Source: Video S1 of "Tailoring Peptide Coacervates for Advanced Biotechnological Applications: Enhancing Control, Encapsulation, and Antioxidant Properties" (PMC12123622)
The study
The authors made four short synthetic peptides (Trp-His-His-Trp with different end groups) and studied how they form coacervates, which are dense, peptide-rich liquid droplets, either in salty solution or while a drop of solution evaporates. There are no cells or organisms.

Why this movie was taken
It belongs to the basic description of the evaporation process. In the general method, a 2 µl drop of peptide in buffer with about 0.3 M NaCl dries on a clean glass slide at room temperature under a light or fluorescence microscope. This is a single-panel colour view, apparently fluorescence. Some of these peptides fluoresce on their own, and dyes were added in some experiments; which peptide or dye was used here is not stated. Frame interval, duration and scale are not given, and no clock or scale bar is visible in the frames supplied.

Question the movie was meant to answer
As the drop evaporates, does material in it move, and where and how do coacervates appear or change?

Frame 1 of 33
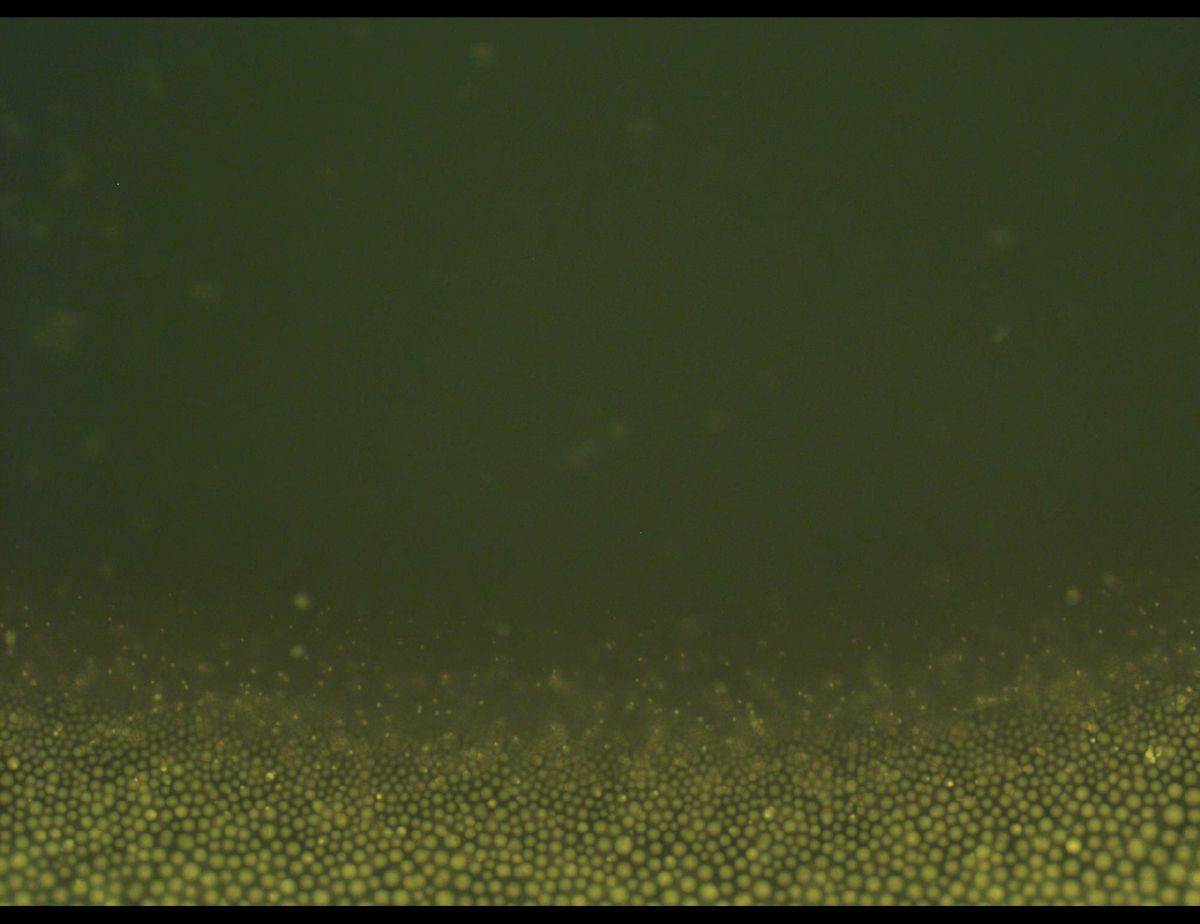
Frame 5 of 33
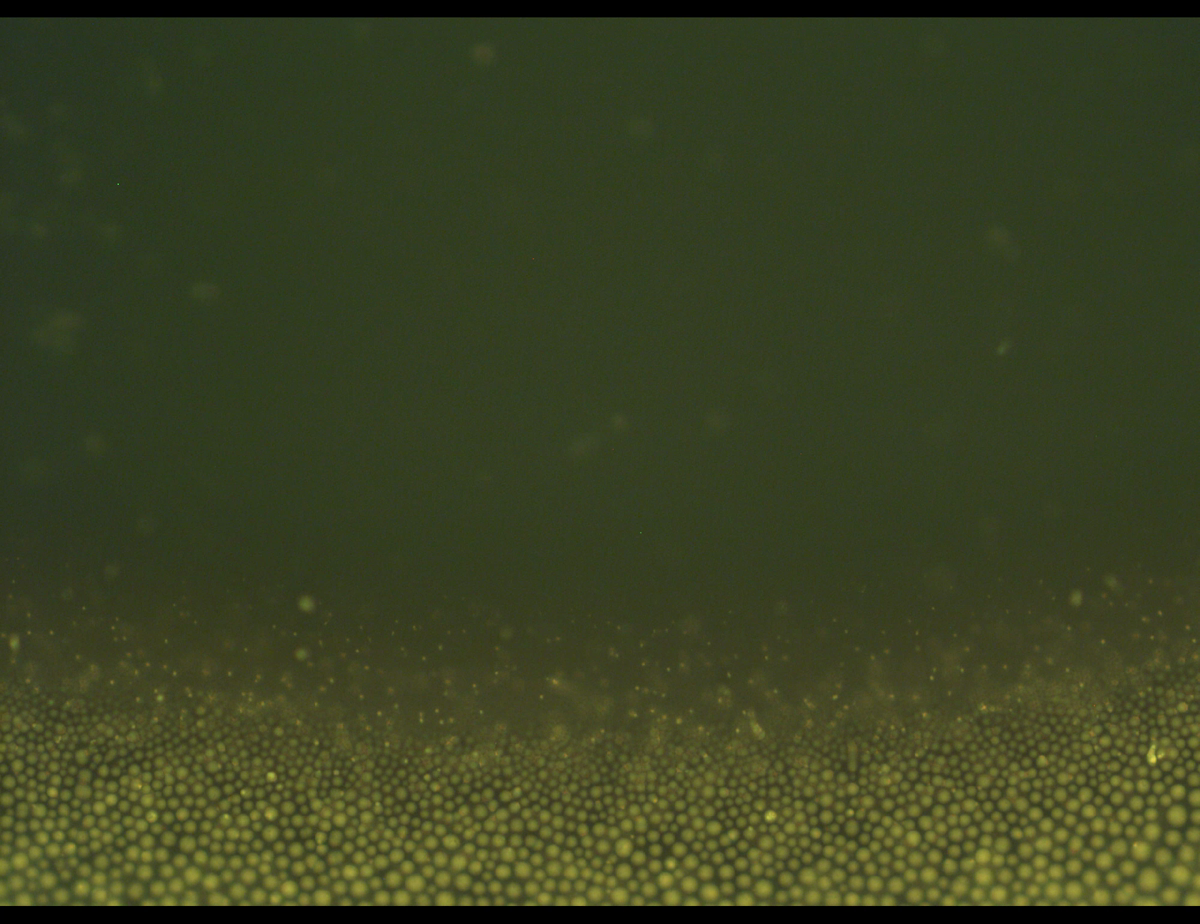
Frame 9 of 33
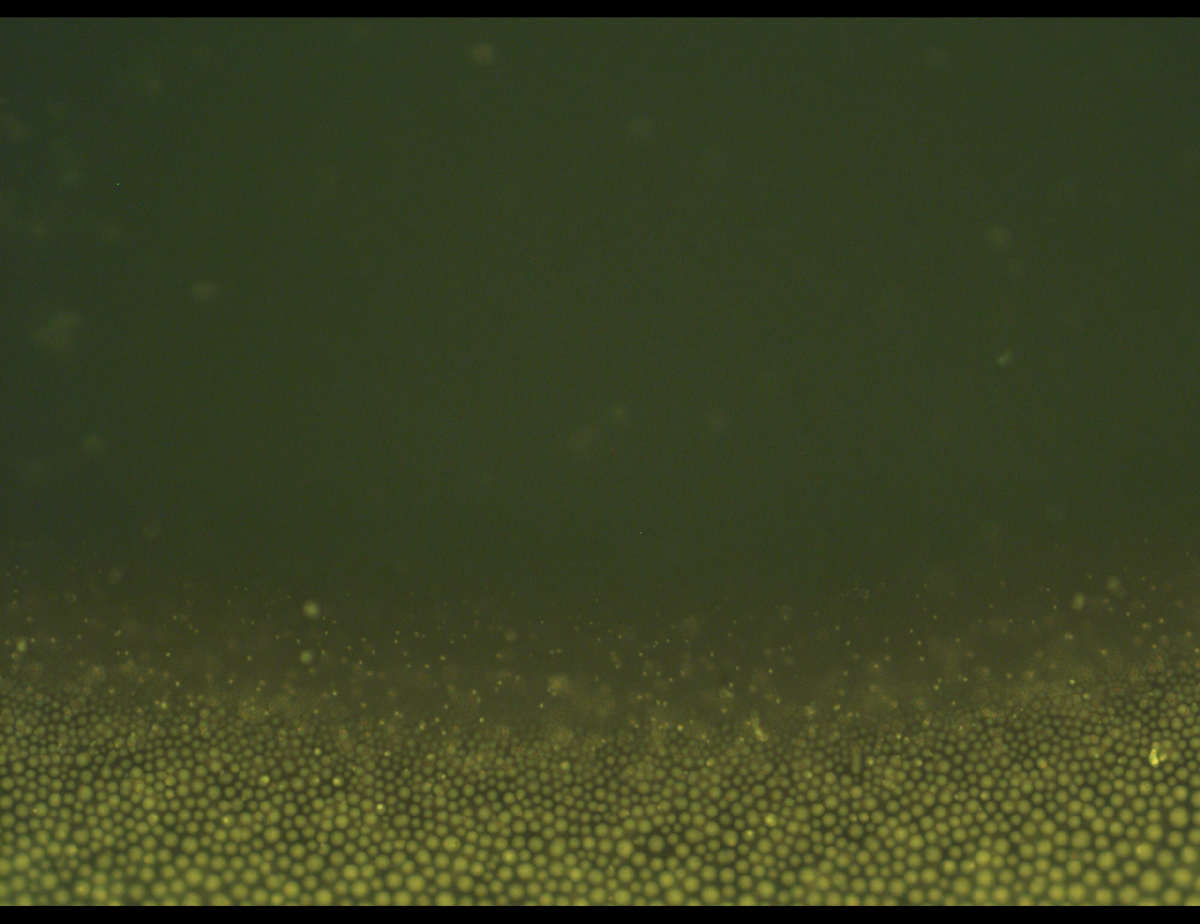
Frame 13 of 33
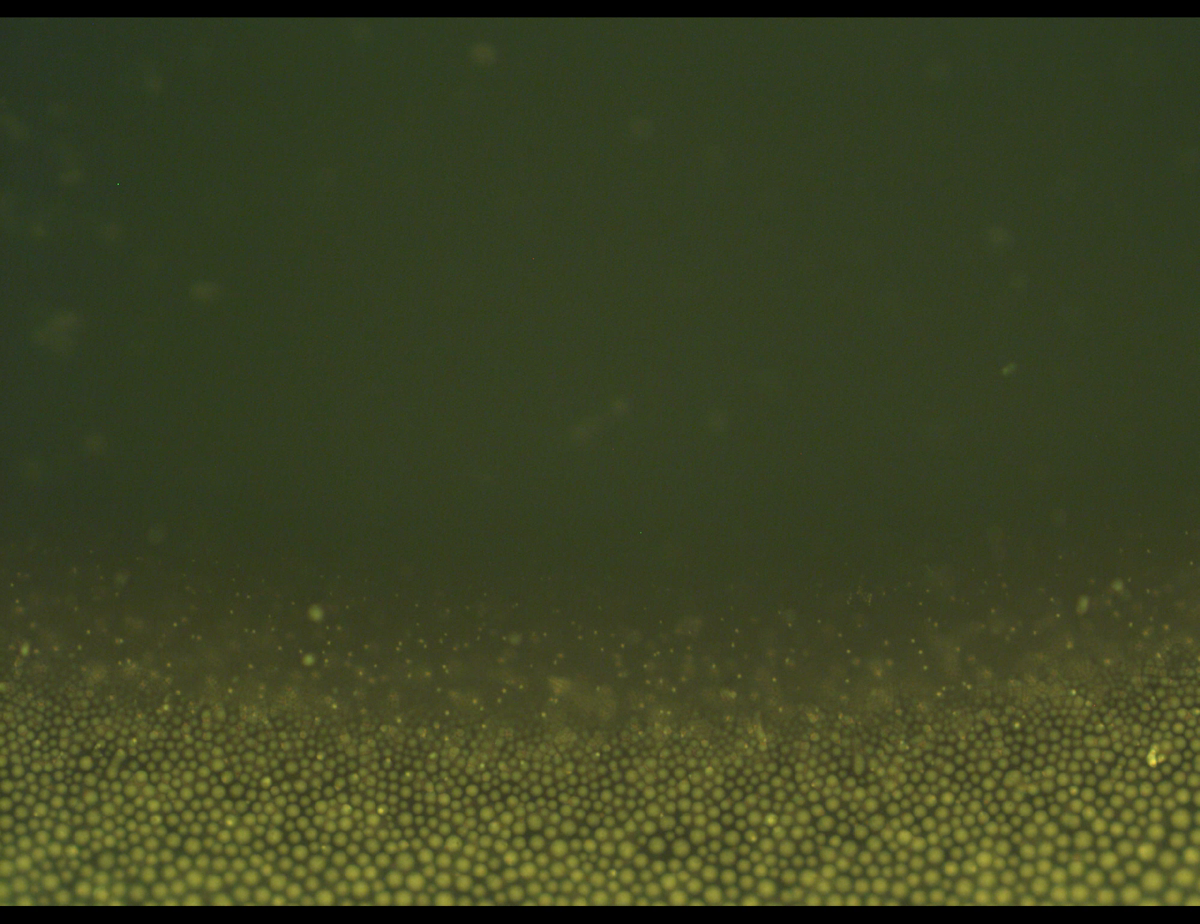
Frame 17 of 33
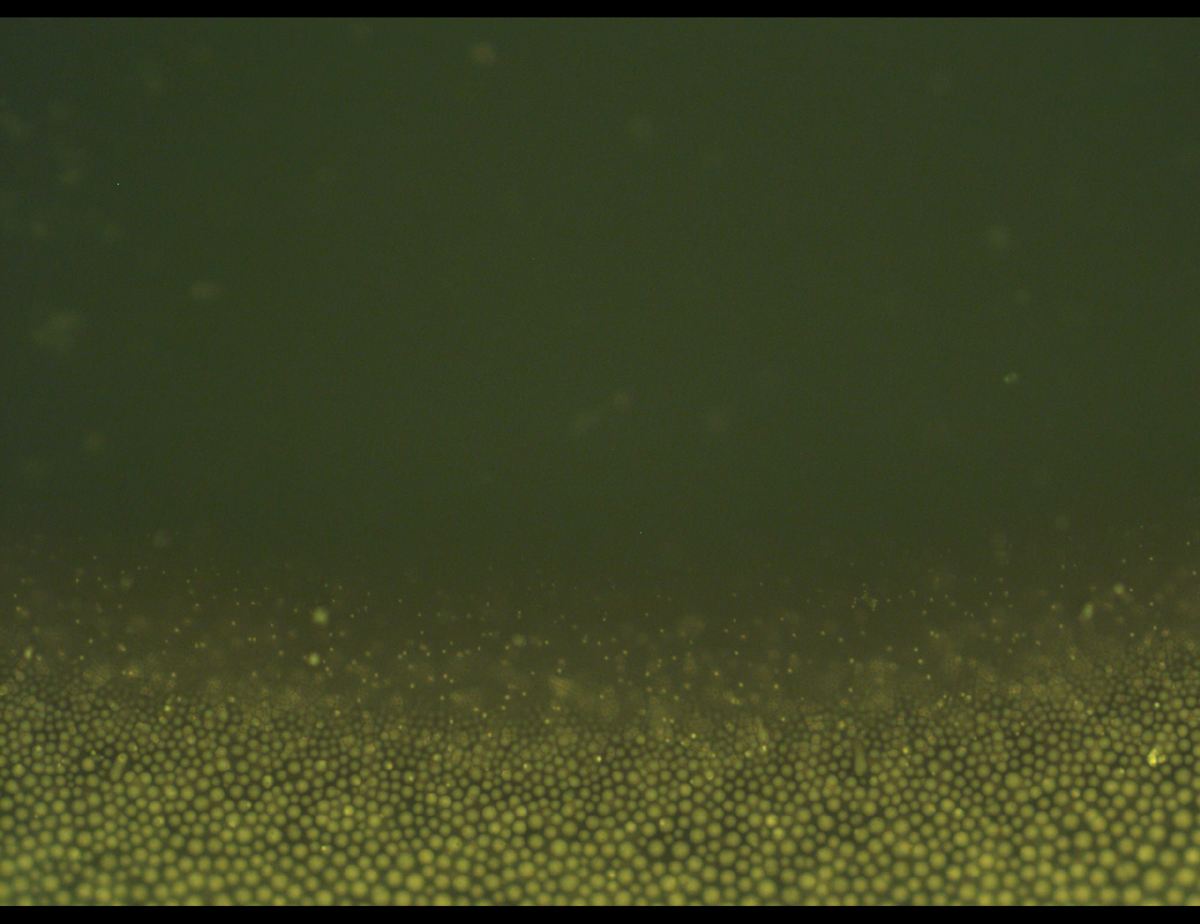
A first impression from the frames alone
Coarsening conserves covered area instead of the volume expected for spheres. Seen, from the earlier measurement: droplet number falls by about one-fifth, mean radius rises by about one-eighth and covered area is unchanged. Geometry: merging spheres, or caps of fixed contact angle, conserve number times radius cubed. For this loss of number, similar-shaped droplets should gain only about 8% in radius and covered area should fall by about 7%. The rounded values instead give roughly 14% more volume if the droplets are spheres. Inference: either the coacervates are flattened to a nearly fixed height, or condensation and arriving specks add peptide while they merge. Area conservation is therefore not by itself evidence for coalescence alone, as the notes assumed. The rounding and the spread of sizes are important caveats.

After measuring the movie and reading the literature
Merging peptide droplets keep their covered area
As packed peptide droplets merge near the edge of a drying drop, the area they cover stays almost constant; much of the apparent volume gain is image blur, and single mergers only hint that the droplets are somewhat flatter than spheres.

Near the edge of a drying drop, peptide coacervates pack into a raft and merge. The first reader noted that their number falls and their size rises while covered area stays the same, and argued that spheres should have lost area. No droplet height exists for this movie, so any statement about shape below is inference.

The description reproduces. In rows 790-900 number falls 25%, mean radius rises 16%, covered fraction goes from 0.374 to 0.369 and summed cubed radius rises 10%. But the raft drifts and slows toward the edge; a patch carried with it shrinks 6% while losing a third of its droplets. And soft images make small droplets look too small. Rendered spheres that exactly conserve volume return, through the same measurement, an 8-11% volume 'gain' and only a 3-4% area loss. The population numbers therefore cannot exclude ordinary spherical coalescence.

Single mergers test it better. Of 103 measured fusions, 91 are two-body by tracking. In the strictest 52, half-maximum summed cubed radius is 1.368±0.022 and 42 of 52 exceed the largest sphere render (1.22); fixed-height droplets would give 1.52. Contrast rises 14-22%, against 30-48% for spheres and 12% for fixed height. Non-fusing neighbours barely change, which argues against general addition of peptide. Brightness rises as about the square root of radius, between sphere and pancake.

Other measurements disagree. In the same 52 events the second size estimator gives 1.221±0.021, equal to the upper sphere render. Droplet profiles are domed, fitting sharp-edged discs badly. Camera gamma can weaken the brightness argument. In Video S3, the large-droplet band keeps its cubed sum (+0.6%) and loses 4.9% of area, as spheres should, and fusions there brighten like spheres; only the small-droplet band shows an excess. That size dependence is what blur predicts.

The source paper describes the coalescence, size gradient and flattening at the falling water surface, with AFM and SEM images of flat-faced coacervates (Figs 3, 6, S3-S5). It does not do area or volume bookkeeping in the parts read. PMC8160217, also opened, reports rim coarsening in another drying system.

What remains is modest: area is nearly conserved, the claimed 14% volume excess is largely a measurement effect, and partial flattening during wet merging is possible but unproven. The reader's caution that constant area is not evidence of coalescence alone is sound. Confocal heights before and after single fusions would settle it.

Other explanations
1. Spheres plus blur, defocus and estimator bias, about 40%. For: renders reproduce the fixed-window numbers; LoG per fusion reaches the sphere range; Video S3 large droplets conserve r cubed. Against: half-maximum radius and contrast per fusion fall outside every sphere render tried, but the renders do not cover all focus and gamma settings.
2. Condensation or absorbed specks add peptide, under 10% as main cause. For: upper-zone non-fusing droplets widen and brighten. Against: that is where focus sharpens; outer non-fusing droplets do not widen (rows 830-895: edge -2 to -9%, LoG 0 to +2%); 243 bystanders gain 1.4% (half-maximum) to 4.2% (LoG) in r cubed. Material added only at the moment of fusion is not excluded.
3. Missed third droplets. Tested: 12 of 103 look like three-body events and are inflated (1.650), but removing them lowers r cubed only from 1.381 to 1.363. Rejected as the main cause in this movie; droplets out of focus above or below could still be missed.
4. True fixed-height pancakes, about 5%. For: r squared is conserved per fusion. Against: brightness increases with radius and per-fusion r cubed (1.37) is below 1.52.

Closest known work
Nearest, PMC12123622 (source, opened): same droplets; reports edge-ward flow, coalescence and flattening during drying. Left as new: only the area and volume bookkeeping during wet coarsening, and the tentative hint of earlier partial flattening.
PMC8160217 (opened): dextran/PEG droplets nucleate at the rim of an evaporating drop, coalesce and coarsen; passages read concern the phase front, and droplets move inward; no per-fusion bookkeeping there.
PMC10847435 (opened): packed rim compartments that do not coalesce; contrast case.
PMC7483418 (abstract only): drying emulsion drops imaged with confocal microscopy.
PMC8924231 (abstract only): maturation versus coalescence in aged condensates.
Searches for constant-coverage growth and quasi-2D coalescence found no coacervate paper making this measurement; ten or fewer title/abstract searches cannot prove absence.

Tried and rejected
Free fitting of blurred disc and sphere profiles was degenerate, not used. One calibration script returned nothing, split into checks. LoG radius in checks was clamped at 3.5 px for small parents; a check repeats it unclamped. Edge radii just after fusion are inflated while the child is elongated (r cubed 1.51 falling to 1.46), so later child frames were used. Third-droplet contamination tested and small. Widespread accretion not supported. Video S3 fusions too few and partly three-body.

